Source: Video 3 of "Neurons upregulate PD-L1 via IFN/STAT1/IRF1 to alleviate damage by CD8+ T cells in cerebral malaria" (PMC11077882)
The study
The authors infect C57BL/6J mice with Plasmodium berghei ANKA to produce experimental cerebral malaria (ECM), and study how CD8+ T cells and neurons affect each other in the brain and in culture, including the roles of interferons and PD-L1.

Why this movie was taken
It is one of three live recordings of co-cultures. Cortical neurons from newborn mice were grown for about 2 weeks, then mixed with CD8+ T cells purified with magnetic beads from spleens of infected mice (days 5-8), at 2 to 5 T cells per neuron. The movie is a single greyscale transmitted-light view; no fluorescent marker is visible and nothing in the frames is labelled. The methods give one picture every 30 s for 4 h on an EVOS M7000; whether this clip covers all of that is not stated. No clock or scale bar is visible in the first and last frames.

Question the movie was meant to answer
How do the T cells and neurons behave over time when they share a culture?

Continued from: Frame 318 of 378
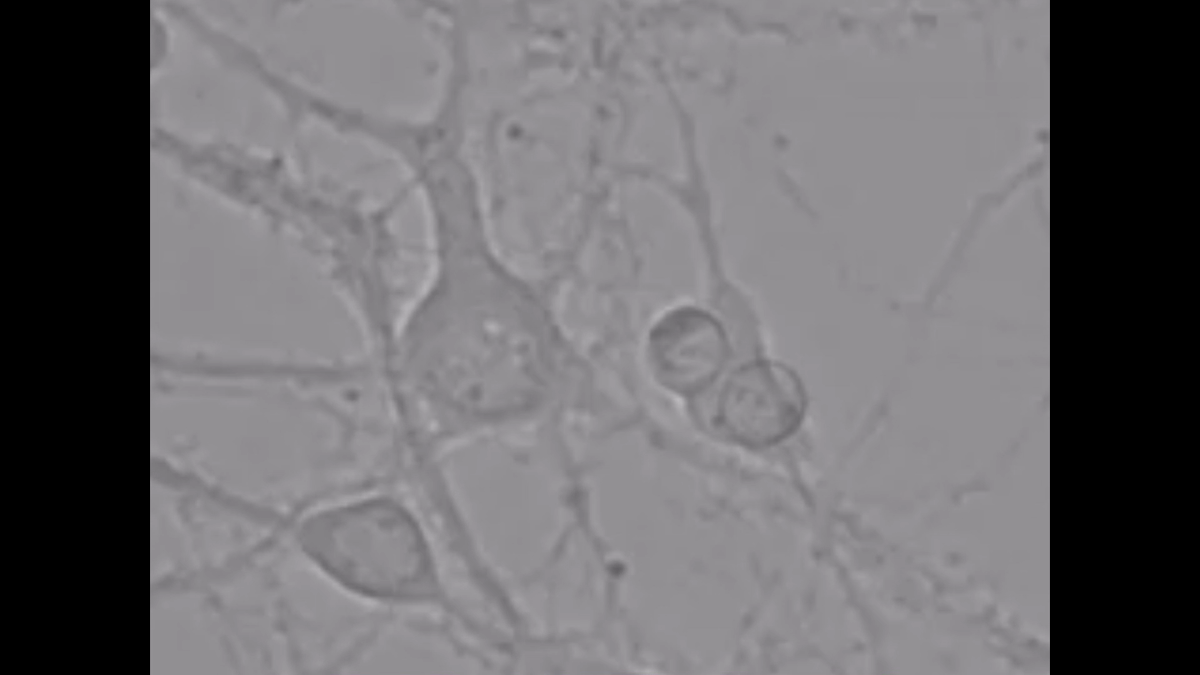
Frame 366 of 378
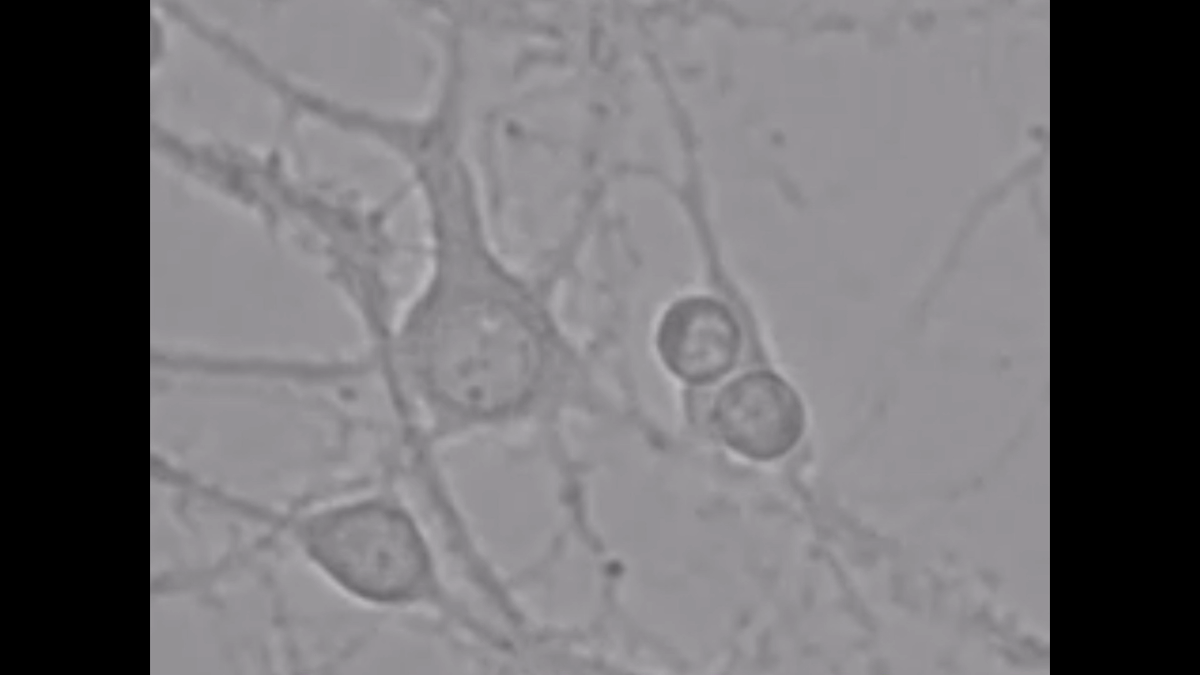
The two daughter cells are still mechanically active but not migrating. The upper one moves early by about a sixth of its diameter, back toward the spindle-shaped neuron's upper process, reversing its last drift. The lower one stretches outward midway, turns angular, then rounds again nearer the lower process. The pair turns by roughly 15 degrees, into closer line with the neuron's long axis. Each deformation relaxes without a lasting leading edge, so transient cortical contraction or pushing probably jostles cells held by weak adhesion. At 30 s per frame, they have stayed together for about two hours after cleavage, although a surviving bridge cannot be resolved.

The lower daughter's pale crescent disappears as it shifts and regains even density, which favours overlap with the soma margin over a lasting bleb.

The large neuron's nuclear outline and probable nucleoli become clearer. The spindle-shaped neuron's lower process fades beside the cells, but distant neurites fade too, so focus is likelier than injury. No soma blebs, and prolonged proximity still causes no visible killing.

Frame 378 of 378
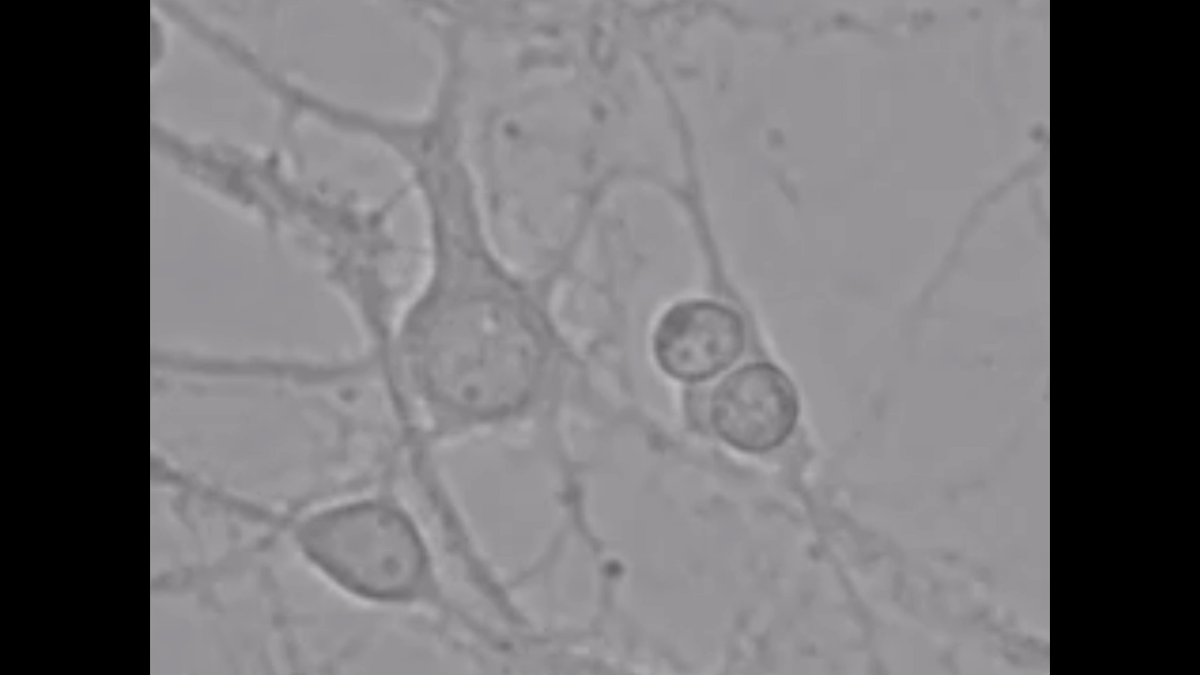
The two daughter cells draw slightly closer together, and the upper one again becomes oval across the line joining the pair. The lower one moves back toward its sister by about a tenth of its diameter, narrowing but not closing their gap. Cortical tension or mutual adhesion could drive this, and light pressure between the cells could help flatten the upper one. It also shows small dark spots inside, but without labels these could be nucleoli, granules or a focus effect.

The spindle-shaped neuron's lower process is clear again, as are distant neurites, so its earlier fading was optical. All three somata remain smooth, without blebs.

At 30 s per frame, the daughters have stayed beside this neuron for over two hours after cleavage. Overall, the movie shows a probable CD8+ T cell dividing during a prolonged, low-motility association, without visible neuronal killing. It cannot show whether antigen recognition, interferon signalling or PD-L1 restraint occurred, nor exclude subtler loss of neuronal function.

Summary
Activated CD8+ T cells scan surfaces for antigen on MHC class I. Recognition can stop their crawling and trigger killing or interferon-γ release, while priming can commit them to divide even away from their target. Here one unlabelled round cell, probably a CD8+ T lymphoblast, overlaps a spindle-shaped cortical neuron and drifts only about four-tenths of its diameter before dividing. Frames 1-2 are probably one repeated still from another time and may show a different, smaller cell. Times below assume 30 s per frame throughout and ignore that gap. The parent remains round until about frame 95 (47 min), is furrowing by frame 101 (50 min) and is cut into two nearly equal daughters by about frame 125 (62 min). They stay rounded and paired to the end (189 min), over two hours after cleavage, pivoting slowly and briefly deforming without effective crawling. Repeated fading and ghost-like looks followed focus: the pear-shaped neuron paled and darkened in step with the round cell. After frame 3 the neurons keep continuous main processes and do not bleb.

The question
This movie answers partly. A probable T cell stays with one neuron in a prolonged, low-motility association (frames 3-95), divides there (95-125), and its daughters remain beside the neuron (125-378). No visible killing follows: frames 85 and 378 show smooth somata and continuous processes. In the paper's first companion recording, a neuron reached by a round cell loses its smooth outline within about 150 frames, so similar imaging can reveal such damage. Mitotic rounding can explain some of the immobility, several round cells in the second companion recording also barely move, and human CD8+ T cells are less motile on neurons than on astrocytes (PMC8100528), so stillness is not proof of antigen arrest. Overlap in projection does not prove membrane contact either, and the cell's identity is inferred. With one dividing cell and no neuron-free control, the movie cannot show typical behaviour, whether the neuron promoted division, or any role of interferons or PD-L1.

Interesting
First, the probable T cell divides over a neuron. Division is certain, but its identity and dependence on neurons are not. Labelled CD8+ T cells cultured with or without neurons, with MHC class I blocked in some cultures, would test whether neurons sustain proliferation or merely host cells already committed by priming.

Second, the daughters separate after cleavage, draw back together, then stay paired and rounded for two hours, deforming without stable polarity. A persistent midbody, mutual adhesion or poor recovery of motility could explain this; pairing is clear, its cause is not. Membrane and tubulin labels with a viability dye would separate these.

Third, the spindle-shaped neuron's broad upper shaft in frame 1 is already a thin process when focus returns, by about frames 8-12. The change spans the jump, so my "no injury" reading does not cover it. It could be remodelling, early retraction, or a flat overlying cell rounding up for mitosis, which would challenge the T-cell identity. The field in frame 1 lies beyond where the clip's slow drift ends, so the still may even be later; its compact cell and vacuolated body could then be the daughters. Confidence is low; continuous imaging with neuronal, glial and CD8 markers would decide.

